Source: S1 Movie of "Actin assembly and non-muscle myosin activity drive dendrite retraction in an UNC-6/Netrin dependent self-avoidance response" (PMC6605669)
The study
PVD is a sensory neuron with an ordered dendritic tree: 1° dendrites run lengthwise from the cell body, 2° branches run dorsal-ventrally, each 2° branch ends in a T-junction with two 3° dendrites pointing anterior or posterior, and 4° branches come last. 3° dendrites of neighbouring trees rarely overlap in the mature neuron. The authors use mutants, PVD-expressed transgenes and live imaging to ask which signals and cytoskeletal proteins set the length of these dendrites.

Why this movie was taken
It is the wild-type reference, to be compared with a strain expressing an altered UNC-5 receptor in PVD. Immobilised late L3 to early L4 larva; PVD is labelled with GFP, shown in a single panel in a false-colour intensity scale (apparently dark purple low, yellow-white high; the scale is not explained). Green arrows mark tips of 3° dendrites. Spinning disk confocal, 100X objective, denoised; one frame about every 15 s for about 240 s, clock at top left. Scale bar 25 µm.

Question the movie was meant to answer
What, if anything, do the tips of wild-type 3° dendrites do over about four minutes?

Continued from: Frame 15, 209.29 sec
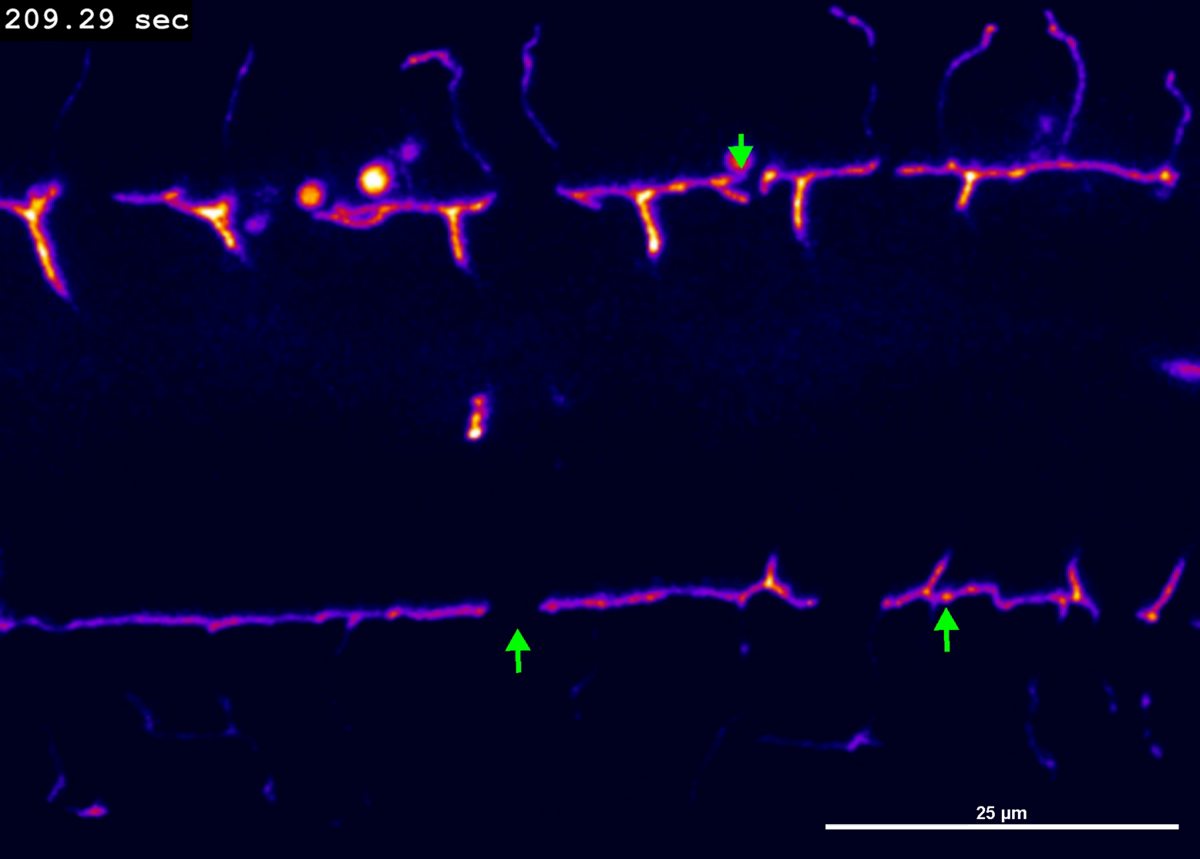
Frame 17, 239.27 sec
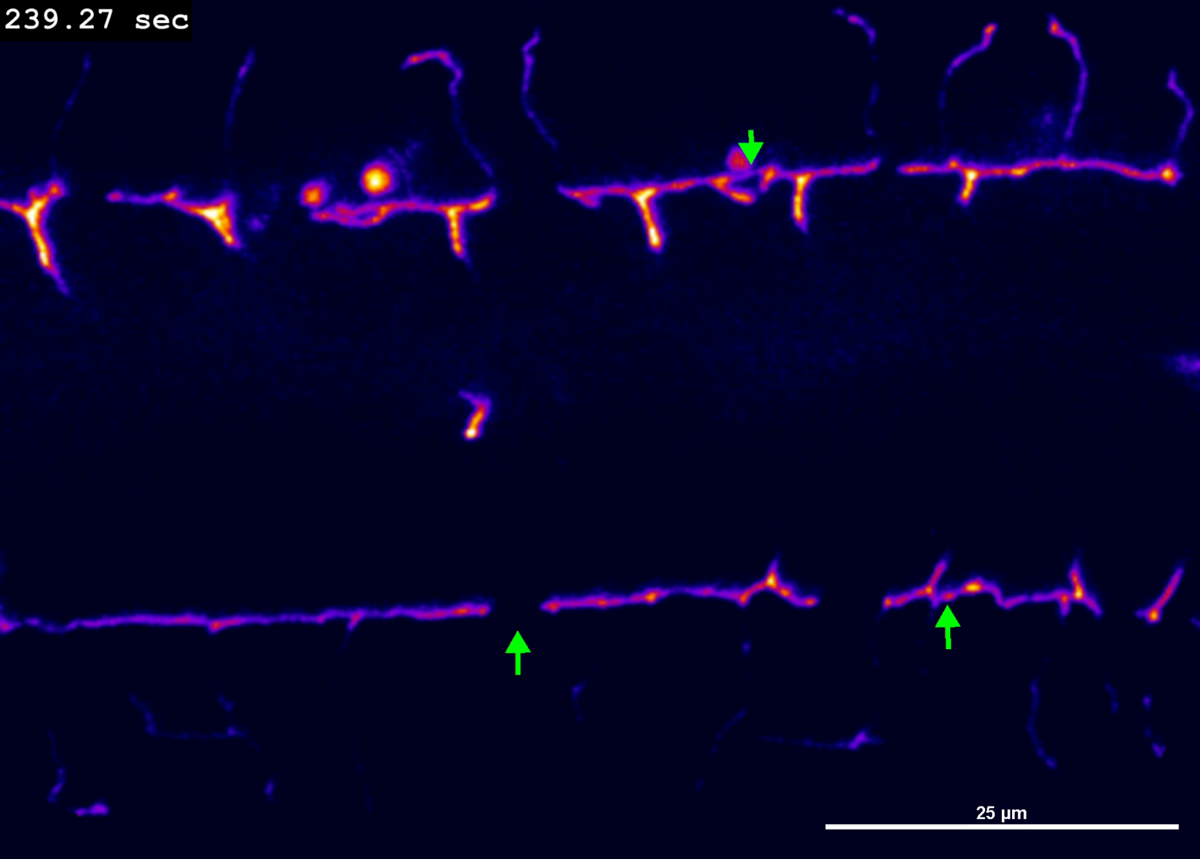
PVD's upper marked pair of 3° dendrites now appears to meet. One dendrite's dim upper prong advances about 0.4 µm in the first 15 s. In the last 15 s a thin process spans what remains of the gap, while the neighbour's bent tip bulges about 0.3 µm toward it, so both sides probably contribute. The lower prong persists. The bridge's speed and thinness suggest actin-rich, filopodium-like protrusion, although a granule overlies its base and an existing process could have come into focus. The movie ends before any response to contact could be seen.

The hooked dendrite still joins its sister's base, about two minutes after they first appeared to touch. The lower marked gap stays open at about 3.5 µm, while that tree's opposite arm pauses. A thin side process appears at the top of a central 2° branch, a different one from the branch that carried the earlier spur, which has faded from view; focus confounds both.

Over four minutes, wild-type 3° tips therefore grow, pause and retract independently. The lower pair's withdrawal fits contact repulsion, but these frames do not establish contact as its cause or UNC-5's role.

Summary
PVD covers the body wall by growing 3° dendrites toward their neighbours while adjusting each tip separately. Over 240 s the branching pattern stayed stable and the tips, with a few short side stubs, did the work. In the lower marked pair, one dendrite grew about 1.2–1.4 µm toward its neighbour, narrowing the gap to about 1 µm or less by 59 s. The neighbour, static until then, withdrew first, by about 0.7 µm in 30 s. The advancing tip followed from 74 to 119 s and lost all its gain, and the gap stayed open at 3–3.5 µm. Inside the forked tree, a hooked dendrite grew about 2.5 µm and apparently met its sister's base by 119 s. The link thinned around 179 s without clearly breaking and was firm again by 209 s. In the upper pair, a stub came and went behind one tip, which then forked by 149 s; its upper prong and the neighbour apparently met by 239 s. Local actin assembly and loss probably drive these changes, but GFP shows only shape. The 1° and proximal 2° dendrites faded through focal drift, not pruning.

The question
Wild-type 3° tips are dynamic: within four minutes they grow, pause, retract and sometimes appear to touch. The movie answers this part clearly. Advance (0–59 s), staggered withdrawal of both tips (59–119 s) and a lasting gap (to 239 s) at the lower pair are the best evidence, and match what self-avoidance would look like. Whether contact triggers withdrawal is answered only partly. No contact was resolved before the lower pair withdrew, although a brief touch between 15 s frames or a very thin bridge is possible. The forked pair met by 119 s without clear recoil, and the upper pair met too late to judge. UNC-5's role needs the comparison strain. In its companion movie one facing pair keeps a gap of about 1–2 µm for 12 minutes, but one animal of each cannot settle the cause.

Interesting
1. Both lower dendrites withdrew, and the one that had barely moved went first. A signal acting on both membranes, after a touch too thin to see, could explain this. The withdrawal and its order are fairly certain, its cause is not. Faster volumetric imaging with a membrane marker, in wild type and *unc-6* or *unc-40* mutants, would show whether touch comes first.

2. The forked pair stayed apparently joined for two minutes. Sister dendrites might tolerate contact longer, or pass at different depths. Two minutes may also be too short: in the study's hour-long LifeAct movie, one arrowed pair seems to stay together for a few minutes before parting. Confidence is low, because the link is near the resolution limit. Super-resolution imaging, or electron microscopy of the same animal, and longer movies would separate these.

3. The lower T-junction tree's other arm grew, shortened and regrew without visible contact, ending about 1.1 µm longer while the marked arm lost its gain. Tips may therefore cycle spontaneously and separately, as PVD filopodia do in other work (PMC13246438). Confidence is moderate. Imaging PVD actin alongside a membrane marker, and measuring retraction rates against neighbour distance, would give the contact-independent baseline.

